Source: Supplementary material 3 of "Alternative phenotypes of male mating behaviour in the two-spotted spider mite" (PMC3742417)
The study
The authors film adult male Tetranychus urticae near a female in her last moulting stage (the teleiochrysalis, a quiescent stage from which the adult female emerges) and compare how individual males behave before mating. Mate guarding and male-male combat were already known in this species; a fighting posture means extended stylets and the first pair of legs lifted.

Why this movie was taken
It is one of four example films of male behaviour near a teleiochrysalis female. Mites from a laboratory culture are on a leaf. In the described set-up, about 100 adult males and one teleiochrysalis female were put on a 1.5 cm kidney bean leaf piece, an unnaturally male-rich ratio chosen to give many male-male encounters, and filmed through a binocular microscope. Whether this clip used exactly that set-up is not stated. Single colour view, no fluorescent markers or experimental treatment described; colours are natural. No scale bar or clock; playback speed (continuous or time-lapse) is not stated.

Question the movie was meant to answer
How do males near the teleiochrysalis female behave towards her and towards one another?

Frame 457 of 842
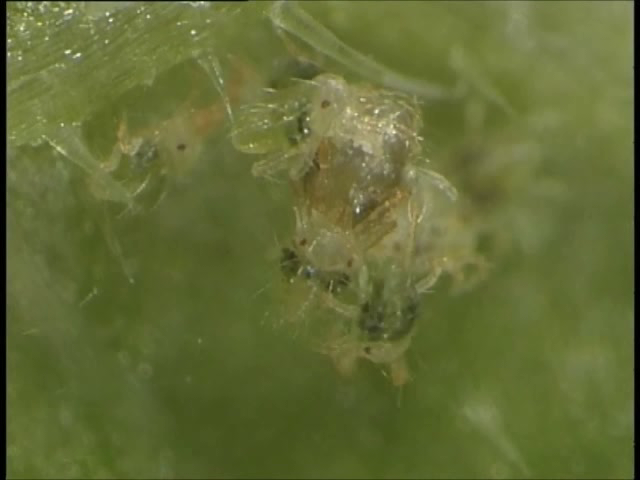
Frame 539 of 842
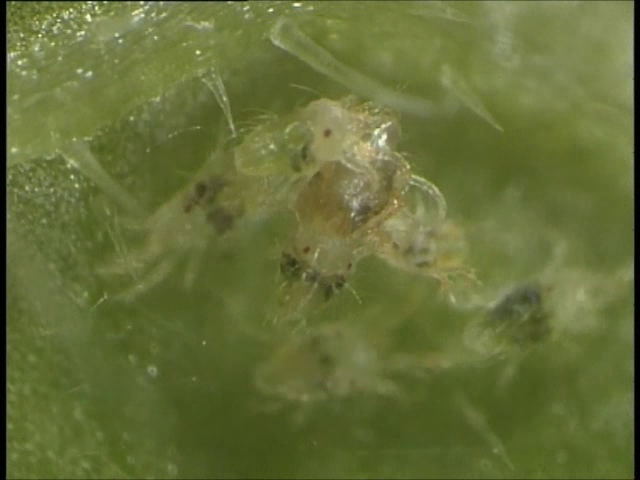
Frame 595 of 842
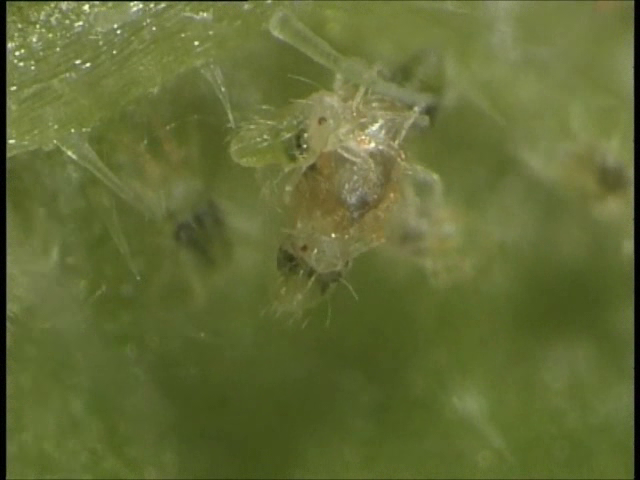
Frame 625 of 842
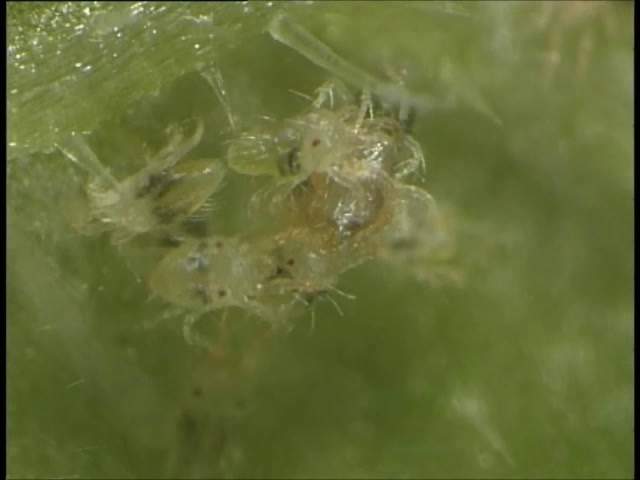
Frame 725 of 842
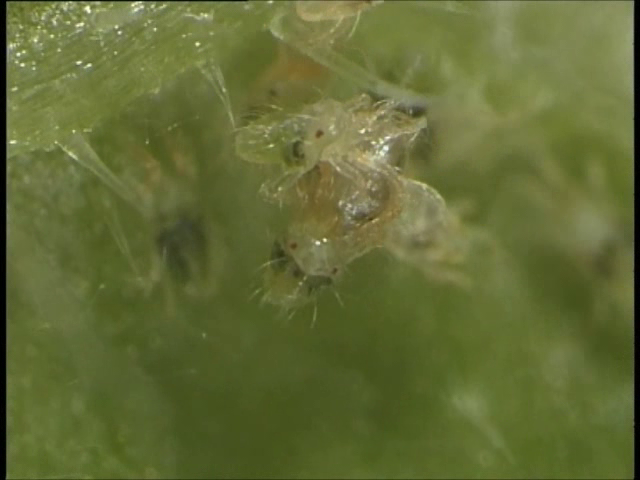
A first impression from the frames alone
A short straight glassy peg at the female's flank gives way to a lasting translucent arch. Seen: through frame 361 a short, pale, nearly straight finger projects from this flank. At 385 a second thin line appears beside it. After a rover stands here at 409, a curved glassy arch is present (433, 481, 539) and persists, looking like a clear dome with lines inside by 697-817. The notes do not explain it. Inference: it may be (a) the bent hind legs or hind body of another attendant that wedged in around 409, (b) the flank attendant changing posture, (c) the quiescent female's own straight leg being displaced or starting to move, or (d) old cuticle lifting. Option (a) would raise the attendant count earlier than the notes do. Options (c) or (d) would be an early moult sign. I favour an attendant's legs or body.

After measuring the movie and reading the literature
Guarding male mite's bent leg changes position
A pale finger beside the quiescent female mite is replaced, while another male walks over it, by a see-through arch that is best read as the bent leg of a male already stationed there, with no sign that she is moulting.

Males of the two-spotted spider mite wait on or beside a quiescent female until she moults. In this clip several wait at once while others walk over them. The first reader saw a pale peg at her flank give way to a glassy arch and asked whether it was a male's leg, a new male, or early moulting.

First, what cannot be shown: a rover covers the site at 411-419, so the change is not seen happening, and its cause is untested. It is a single event.

The change is real. Peg templates never match above 0.8 after frame 409, and arch templates rise to a median of 0.74 in 603-841; between 423 and 475 neither fits well. A bent limb was visible in 38 of 38 unobstructed sampled frames from 425 to 841. The thin line said to appear at 385 was there by 255, and the dome is a bent tube.

Who owns it? Tracked whole, peg and arch follow the female more than the attendant in 5 of 5 windows, which speaks against a male's leg. Split into parts, the picture changes. The end at the female moves with her (weights 0.83-1.18 in 5 of 5 windows), while the peg's tip (0.33-0.60) and the arch's knee (0.33-0.56) and outer limb (0.14-0.57) move between her and the attendant. A leg bridging the two animals predicts this, and a stiff leg of the female does not. Depth could mimic it in part, the outer limb's junction with the male is always blurred, and the inner line follows the female, so I leave it unassigned.

I give 85% to the resident attendant's leg for the arch and 70% for the peg being the same leg earlier. Against the latter, the peg's outer end looks closed at 343-351 and the streak below it is weak. Females in movies 1 and 4 have pale leg rods of their own. No second eye or body marks a new attendant in the sampled frames. She is silvery, which precedes moulting by about two hours, but that was so from frame 1 and I saw no crack.

The switch occurs in 0 of 3 other movies sampled. The paper calls the males in movies 3 and 4 sneakers that stay put when disturbed, and does not describe leg shifts in what I read; its two figures show other things. A guard that probably shifts one leg while staying in place fits that account and adds little.

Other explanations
1. A leg of the female herself, for peg or arch (peg about 22%, arch about 9%). For: quiescent females in movies 1 and 4 carry pale blunt rods, and in movie 4 also curved limbs; whole-part motion follows the female. Against: tip, knee and outer limb do not move fully with her; outer limb leads to the attendant.
2. A newly arrived attendant (about 4%). For: a rover stood here at 403-421. Against: in the sampled frames only the old attendant's eye and body are seen at the arch; focus could hide a deeper body.
3. Old cuticle lifting (about 2%). For: she is silvery, which others place about 2 h before ecdysis. Against: silvery from frame 1; the structure is a bent tube that changes angle and recovers; no cross-line crack seen in sampled frames.
4. Focus or compression artefact (below 1%): focus shifts at 343-359, but peg and arch are each sharp in many frames.

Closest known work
Nearest: PMC3742417 (opened): same movie; sneaker males 'stay put despite multiple disturbances'. Left as new: only that one leg of one such guard probably changed pose.
PMC5513254 (opened, passages): sneakers are young males that do not respond to challenge and are less attacked when mounted; leg pose not mentioned in those passages.
PMC10391926 (opened, passages): silvery phase about 2 h before ecdysis; moulting starts with a cross-line and guards pull off the exuvia. Not seen here.
PMC5437173 (opened): hits only in the reference list.
PMC6894581, PMC7693151: abstract openings only.

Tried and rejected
Frame differencing found no identical repeated frames. A female-body template over the whole movie correlated poorly (window medians 0.35-0.70), so motion was compared in short windows instead. Whole-part tracking went against attendant ownership until the parts were split. Averaging 343-353 for a lower limb on the peg gave only a weak streak. Withdrawn from my first draft: that the inner line is a second attendant leg, and that movie 4 clearly repeats the arch.

